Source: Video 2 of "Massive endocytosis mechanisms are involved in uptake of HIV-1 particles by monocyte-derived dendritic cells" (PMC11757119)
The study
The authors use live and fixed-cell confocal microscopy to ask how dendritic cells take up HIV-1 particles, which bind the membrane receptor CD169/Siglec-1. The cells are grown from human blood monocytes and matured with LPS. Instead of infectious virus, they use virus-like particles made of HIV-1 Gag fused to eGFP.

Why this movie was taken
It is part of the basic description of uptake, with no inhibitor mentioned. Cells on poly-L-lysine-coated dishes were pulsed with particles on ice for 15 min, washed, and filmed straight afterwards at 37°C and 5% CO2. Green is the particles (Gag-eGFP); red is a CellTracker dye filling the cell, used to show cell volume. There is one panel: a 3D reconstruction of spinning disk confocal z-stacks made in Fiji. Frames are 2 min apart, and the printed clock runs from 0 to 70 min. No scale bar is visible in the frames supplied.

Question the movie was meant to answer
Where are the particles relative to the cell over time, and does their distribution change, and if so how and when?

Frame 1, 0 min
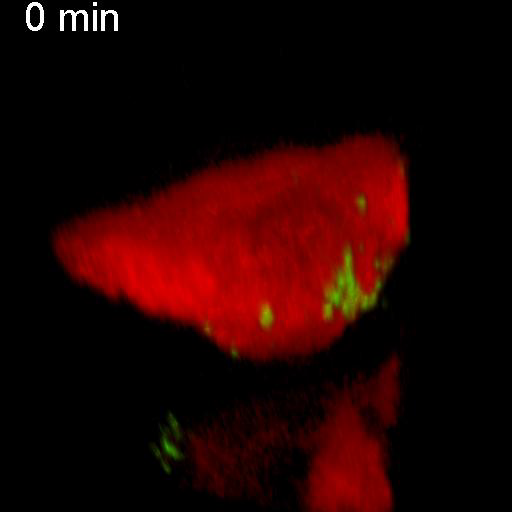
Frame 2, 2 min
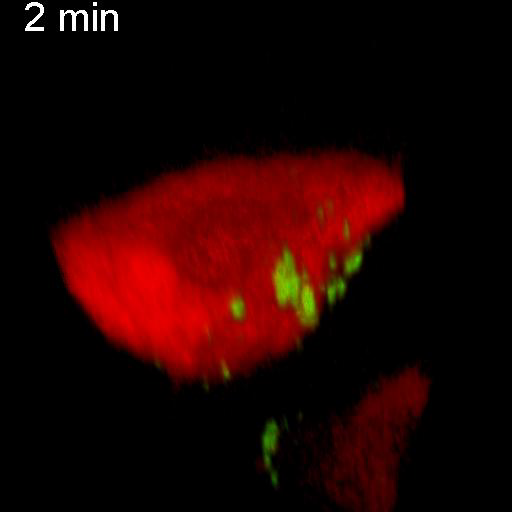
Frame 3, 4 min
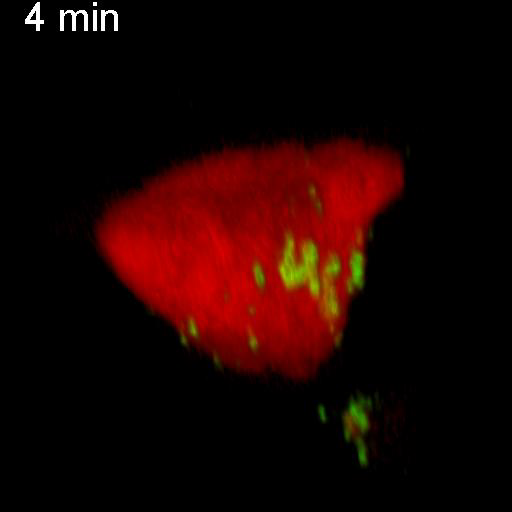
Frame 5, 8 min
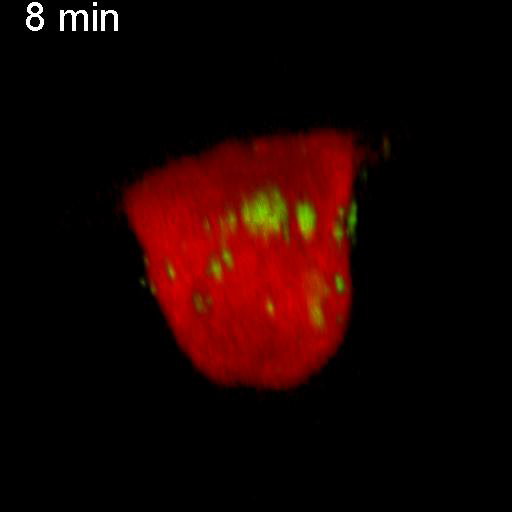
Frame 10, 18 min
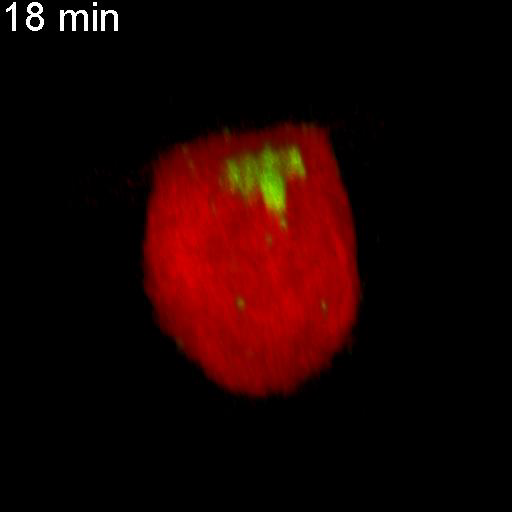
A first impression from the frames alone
A large particle cluster waits, then moves rapidly into the row with a thin particle-bearing thread on its leading side. Seen: the cluster stays deep on one flank to 12 min while smaller puncta already gather near the dish. It then crosses most of the distance to the row in about 4 min. At 14 min a thin Gag-eGFP thread lies between the cluster and the row, on the leading side; my note 4 called it trailing, which looks wrong. At 16 min the cluster is teardrop-shaped with its narrow end behind, and small spots lie behind it at 18 to 20 min. Inference: a leading thread fits a pulled membrane tubule, a particle-lined groove or a track joining two stores, rather than passive drift with uniform cortical flow. The companion cross-section puts the cluster inside the dye outline, so a route different from that of the edge puncta is possible. Caution: the side view probably stretches objects along the optical axis, which is also the direction of the thread.

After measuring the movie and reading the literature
Virus-particle cluster waits, then joins the main store
In one filmed dendritic cell, a clump of HIV-like particles lying about 1 µm inside the dye outline stayed put for at least six minutes and then moved about 5–6 µm in six minutes into the main particle store near the dish; the 'thread' ahead of it is no longer than one small blurred spot, and whether the clump was truly inside the cell is untested.

What decides the matter is missing: no membrane marker, no raw stack, no second cell and no cytoskeletal inhibitor in these files. What follows is one event in one cell.

When this dendritic cell warms up, its bound particles do not all travel together. A patch on one flank breaks into a row that heads for the dish side and a larger clump that stays behind. Video 1 is a reslice of the same cell with a scale bar, so distances can be measured. After correcting for drift, the clump stays 7.7–7.9 µm from the dish from 6 to 12 min, then moves 2.5 µm in 2 min; its trailing edge goes from 8.75 to 3.02 µm between 12 and 18 min. It shrinks in area before leaving. The nuclear shadow moves while the clump rests and is nearly still when it jumps, which argues against rolling.

The thread does not survive. One spot lies ahead of the clump at 14 min, 0.83 µm tall, at the 90th percentile of 67 isolated puncta. A blurred clump plus one spot reproduces the profile, and the spot does not reach the row. This meets the first reader's own refutation criterion. The second is partly met: the row had earlier shifted at about half the clump's peak speed, so speed does not show a motor.

Location is the interesting part and is unsettled. From 8 to 14 min at least 0.83 µm of dye lies outside the clump on every row, against 0–0.31 µm for 8 of 8 edge puncta at 6–10 min. The clump is dim and orange in the render until 12 min, then bright green. Both fit a pocket or deep invagination, and static depths of 0.8–1 µm are published. Against this, the same measure gave 0.83 µm at 0 min, when the patch should be on the surface, and the three puncta ahead of the clump at 12–14 min lie inside too. A fold or overhang is nearly as likely.

The source prints this cell in Fig. 1E and describes polarization followed by entry into one compartment, without smaller structures coalescing after internalization. Its other figures are fixed cells or a different cell. Splitting and reforming of dendritic-cell stores is known, as is compartment fusion in macrophages. The only independent movie shows no such event, 0 of 1. What is left as new is the timing of one delayed merger during first formation; the authors' z-stacks of 25 cells could decide the rest.

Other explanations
1) Surface patch carried by cortical flow in or under a fold or overhang (0.40). For: row moved at a comparable speed earlier; rim is non-zero already at 0 min; neighbouring puncta at 12–14 min share the inward position, as if all follow one fold. Against: 0.83 µm or more of dye on every row for 8–14 min, unlike 8 of 8 edge puncta.
2) Whole-cell or nuclear rotation (0.08). For: cell rounds up at 0–8 min. Against: nuclear shift and jump are out of phase; the nuclear segmentation is noisy.
3) Focus drift or rendering alone (0.03 for the movement). Drift is smooth and subtracted; rendering does affect brightness.
4) Particle-filled leading tubule (0.04). For: spot on the leading side, blur touching the cluster. Against: one-punctum length, one-spot fit, gap to the row. An unlabelled tubule or track cannot be excluded.

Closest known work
Nearest: PMC2515344 (passages opened): mature dendritic cells collect HIV into one surface-connected pocket; in live imaging at T-cell contacts a formed compartment splits and reforms. Same: separation and reunion of dendritic-cell HIV stores. Left as new: a delayed merger during first formation, minutes after warming, with timing and speed.
PMC3726685 (passages opened): fusion of virus compartments filmed in infected macrophages; other cell, virus made by the cell, days later.
PMC10065798 (passages opened): particles polarize into a ring 4–6 µm above the basal membrane; fixed times.
PMC11925468 (passages opened): particles along tubular membranes coalesce in macrophages, 30 min–6 h.
PMC4356592 (passages opened): dendritic-cell invaginations 0.8–1 µm deep, similar to the rim here; static.
PMC11757119 (source): same cell, merger not described.

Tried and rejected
Thread as tubule: width against 67 puncta and a one-spot fit; rejected. Stage drift: subtracted, movement survives (right-hand dish reading failed at 14 min; left used). Rolling: out of phase, rejected with noisy segmentation. Dye exclusion as proof of a sac: red inside is raised, partly by green bleed-through; uninformative. Mask-distance depth: 1.45 µm at 0 min, not a clean test. Rim test repeated on all rows: robust at 8–14 min, but 0.83 µm at 0 min and shared by 3 leading puncta, so lowered in weight. Unique route for the cluster: rejected. Speed as proof of active transport: rejected, row speed is comparable.

